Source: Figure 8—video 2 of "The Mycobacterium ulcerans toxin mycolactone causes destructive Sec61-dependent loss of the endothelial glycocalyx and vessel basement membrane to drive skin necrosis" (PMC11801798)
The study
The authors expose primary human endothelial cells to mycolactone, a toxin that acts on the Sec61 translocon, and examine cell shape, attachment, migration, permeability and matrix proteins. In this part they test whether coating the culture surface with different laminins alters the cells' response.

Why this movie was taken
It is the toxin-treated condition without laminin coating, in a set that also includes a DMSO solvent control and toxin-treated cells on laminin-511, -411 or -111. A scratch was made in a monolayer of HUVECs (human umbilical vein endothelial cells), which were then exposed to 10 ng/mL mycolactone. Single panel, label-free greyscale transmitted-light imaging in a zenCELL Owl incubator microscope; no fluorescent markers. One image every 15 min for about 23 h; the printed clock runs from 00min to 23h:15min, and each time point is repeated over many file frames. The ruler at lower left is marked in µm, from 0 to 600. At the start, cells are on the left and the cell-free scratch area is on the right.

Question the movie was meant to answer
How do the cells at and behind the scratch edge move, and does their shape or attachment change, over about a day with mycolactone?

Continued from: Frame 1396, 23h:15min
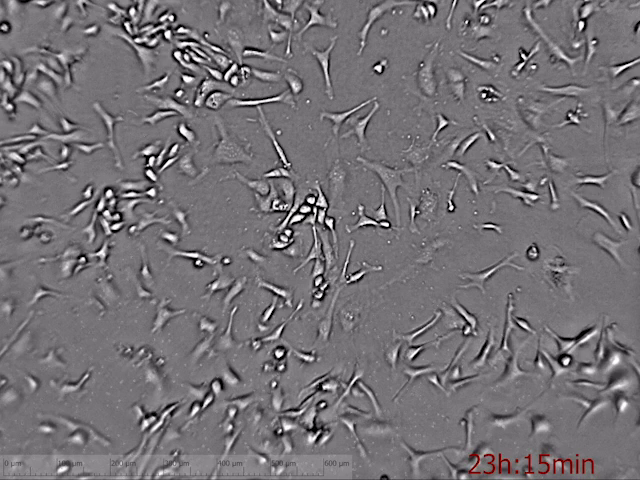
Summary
Endothelial cells close a wound by extending actin-driven lamellae, gripping matrix through integrins and pulling on neighbours through junctions. Mycolactone blocks Sec61-dependent supply of many such proteins, so existing pools should buy time.

The movie fits that delay. By 04h:15min the near margin had advanced roughly 140 µm, allowing for drift, while opposing cells entered the gap. Mitotic cells rounded, split and often flattened within 15-30 min. The near margin then slowed, from about 23-36 µm/h at 1-4 h to 13-22 µm/h at 4-7 h and 11-16 µm/h at 7-10 h, and some cells trailed long processes or moved alone. From about 8 to 10 h the sheet behind it loosened, and narrow, angular cells were widespread by 13h. By 16h the near margin had dispersed into separate crawlers, and some rounded cells failed to respread promptly. From about 17h:15min slender cells formed, loosened and re-formed clumps, exposing bare substrate within the former sheet. Most remained attached and motile, and a cell in the former gap divided and respread between 21h and 22h. Weakened matrix adhesion with persistent contractility is a plausible explanation, but no protein was imaged.

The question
The edge cells first advance largely as a sheet, then slow, separate and crawl individually; cells from both sides populate the gap without restoring a layer. Cells behind the edge also move, align and later clump. Their shape changes from broad and thin to spindle-shaped or branched. Attachment becomes weaker or less extensive in some cells, without mass detachment.

The movie answers what happens clearly for shape and movement, but only partly for attachment, which is inferred from spreading and rounding. Compare 00min, 04h:15min and 07h:15min with 13h:00min and 23h:15min. In the companion DMSO well one margin moved about 52-54 µm/h at 1-4 h and 41-42 µm/h at 4-7 h, the gap closed at about 9-10 h, and the sheet stayed continuous to the end, so the scattering and clumping are probably toxin effects. The early speed difference is less certain because the scratch edges differed. Published work on dermal endothelial cells agrees: elongation and lower VE-cadherin by 8 h of the same dose [PMC8846541], with much of the death delayed to days 3-4 at a similar dose [PMC4504485]. The three laminin-coated, toxin-treated wells also end with narrow cells, clumps and bare patches, so any protection was incomplete; judging its size needs replicate measurements.

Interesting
1. Clumps form and dissolve within an hour or so after about 17h:15min. Some cell-cell adhesion may outlast matrix anchorage, even though VE-cadherin itself is expected to be depleted. I am confident of the remodelling, but only moderately of this cause. Live VE-cadherin and integrin imaging, traction-force measurements and myosin inhibition could test it.

2. Recovery after rounding becomes variable: early daughters often flattened within 15-30 min, and one pair still did so by 12h:30min, but a pair split by 14h:15min was still round at 16h, a pair in the former gap took 30-45 min after 21h:15min, and one round body did not respread from 13h:45min to the end. Respreading may be an early readout of matrix-adhesion loss, though dying cells could mislead. Confidence is low to moderate. Tracking many divisions with a chromatin label and a death marker, in DMSO and on each laminin, would test this.

3. A few cells stay broad and flat while neighbours narrow. They may retain more matrix or adhesion protein, take up less toxin, or be polyploid, like the cell that probably divided multipolarly near 05h. I am confident of the variation, not its source. Tracking followed by laminin, integrin and DNA staining, including in toxin-resistant Sec61-mutant cells, could separate these.

